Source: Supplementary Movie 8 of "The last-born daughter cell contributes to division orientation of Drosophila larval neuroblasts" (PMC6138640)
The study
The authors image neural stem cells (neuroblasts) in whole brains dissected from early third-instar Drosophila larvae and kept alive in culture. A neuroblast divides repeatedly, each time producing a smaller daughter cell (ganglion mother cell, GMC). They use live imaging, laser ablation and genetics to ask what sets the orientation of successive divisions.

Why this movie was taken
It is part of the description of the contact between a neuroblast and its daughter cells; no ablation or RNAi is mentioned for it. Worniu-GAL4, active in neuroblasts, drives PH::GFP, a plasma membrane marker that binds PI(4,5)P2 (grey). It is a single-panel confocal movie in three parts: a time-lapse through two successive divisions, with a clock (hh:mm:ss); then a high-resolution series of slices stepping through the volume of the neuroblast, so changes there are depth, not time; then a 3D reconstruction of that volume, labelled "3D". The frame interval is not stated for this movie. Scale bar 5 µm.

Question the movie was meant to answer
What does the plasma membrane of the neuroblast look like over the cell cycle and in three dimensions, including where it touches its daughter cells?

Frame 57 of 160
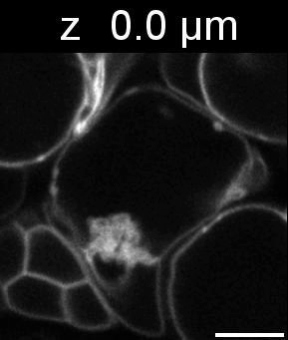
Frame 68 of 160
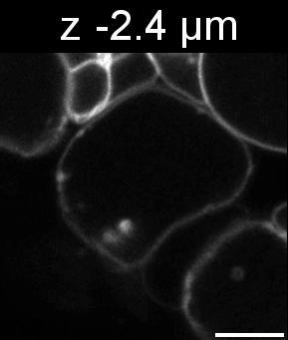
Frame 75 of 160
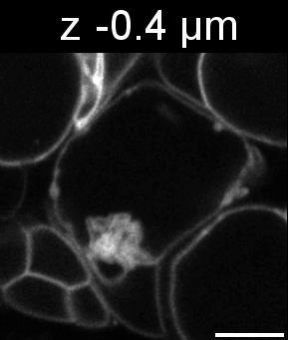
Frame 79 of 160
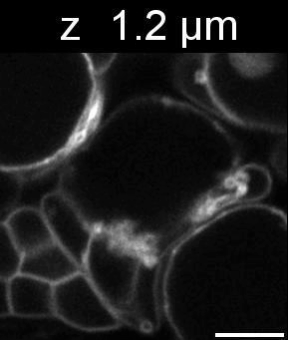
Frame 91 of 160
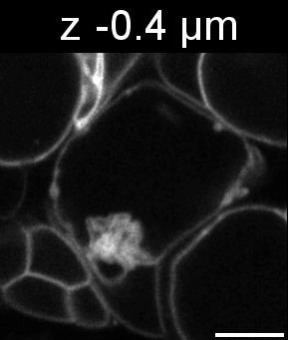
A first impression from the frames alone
Folds sit off-centre on the newest daughter contact and overhang the GMC's edge into the mother. Seen: lobes persist to -2.8 µm although the GMC is already out of section by -2.4 µm. Where the GMC is widest, at 2.0 µm, its border is mostly thin. Lobes have dimmer centres and join a shared base. Inference: these are blind-ended intrusions running sideways into the neuroblast, and could be GMC protrusions sheathed by mother membrane. A one-sided structure could carry directional information that a uniform contact cannot. Ownership of the membrane is not resolved.

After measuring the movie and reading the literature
Folds' apparent overhang mostly reflects a tilted contact
In one fly neural stem cell, membrane folds that seem to hang past the deep edge of its newest daughter stay within that edge once the roughly 36° tilt of the contact is allowed for, while a small sideways spill is real and the folds' position on this incompletely imaged contact remains unsettled.

What cannot be settled comes first. There is one high-resolution volume of one cell; it stops while the daughter is still wide; mother and daughter share one label; no division follows. Centring, ownership, cause and any directional role are therefore untested.

What is seen: a bright tuft of membrane sits on the neuroblast's contact with its newest GMC. Two lobes remain at -2.4 µm, faintly at -2.8, where the GMC is no longer visible, and most of the GMC's roof is thin where it is widest. One of the two lobes has a dim core.

The overhang in depth is mostly geometry in this volume. The contact is tilted 36° (31-40° under jitter), facing negative z, so anything growing straight out of it passes beyond the GMC's pole. Measured in contact coordinates, volume outside the contact on that side falls from 3-12% to 0-2% at three of three thresholds. The GMC cap and the lobe also fade within about one slice of each other.

Several measurements go against a simple centred tuft. Mass extends to the right of the GMC roof in 8 of 8 slices, and 6-9% of its volume still lies outside on that side after correction. Tips lean 0.34 µm further to negative z than the base. The centroid remains 14% of a half-width off, 22-29% without the narrowest slices, 25-40% if the contact runs on deeper. Yet counting only contact up to 1.2 µm reverses the sign, so off-centring is not established. In the same cell's time-lapse the tuft lies near mid-contact in six of six frames of cycle 1 (0.46-0.62), then at 0.32 and 0.52, with 6-25% of it beyond the ends. In Movie 1, one cell over three cycles, it covers most of the contact but lies below its middle in 8 of 9 frames.

The source paper already reports these extensions with this movie: from the interface into the neuroblast, around the midbody, persisting after GMC ablation (Fig. 2d). Figs 4e and 5d draw them centred. It measures no position on the contact, and the authors told reviewers they had no evidence that the tubules matter. LaFoya and Prehoda, the nearest other paper opened, describe progeny filopodia along the neuroblast, so GMC ownership of some membrane stays possible.

I conclude that tilt explains most of the deep overhang in this cell (0.75, inference from one volume), that lateral spill is probably real, and that a one-sided directional cue is unsupported.

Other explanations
1. Genuinely off-centre tuft, for instance around an off-centre midbody. For: bare +z part of imaged contact, Movie 1 skew (8 of 9 frames, one cell), lean of tips. Against: sign flips with how much contact is counted. 0.4 as description of this cell; midbody cause untested.
2. GMC protrusions sheathed by mother membrane. For: driver's PH::GFP outlines both cells; PMC8174105 reports progeny filopodia along neuroblasts. Against: paper reports extensions kept after GMC ablation; Fig. 2d shows a compact bright mass inside the neuroblast at 49 and 59 min, though ablated-cell remnants are possible. 0.2; ownership unresolved.
3. Detached vesicles. Against: lobes join the mass in adjacent slices. For: spots separate from the mass in time-lapse frames 22-27. 0.15 for the stack lobes.
4. Blur or display scaling alone. Against: lobes at -2.0 µm read 93-127 against lumen 7; at most 9 saturated pixels per slice. Explains faint -2.8 signal and one-slice pole difference. 0.05 for the mass.

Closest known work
PMC6138640 (source, opened): same structures, same movie; existence, timing, origin at the interface and centred schematics are reported. Left as new: only where on the contact the tuft sits and how far it spills, in one cell.
PMC8174105 (LaFoya and Prehoda 2021, opened at matching passages): nearest other paper. Same driver and marker type; large neuroblast-progeny contacts with filopodial extensions from progeny that can encircle the neuroblast. Differs: filopodia along the neuroblast, no tuft position within the contact in the passages read.
PMC6524966, PMC8641948: search openings only, not opened. Other searches gave nothing closer in openly licensed papers.

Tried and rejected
Watershed outlines leaked in several slices; only GMC areas at 2.0-2.8 µm used, contact hand-read. First mass estimate included junction membrane above 1.6 µm; redone to z<=1.2 and <=1.6. Neuroblast span by threshold leaked, unused. My earlier plane-projection result rested on one outline; repeated with no tilt, dropped slices, truncated contact, ±15% z scale and 300 jitters: the -z result held, the off-centre sign did not. Movies 9 and 4: no z information, or too noisy. Offset against next division axis: cannot be run, no division follows the stack.

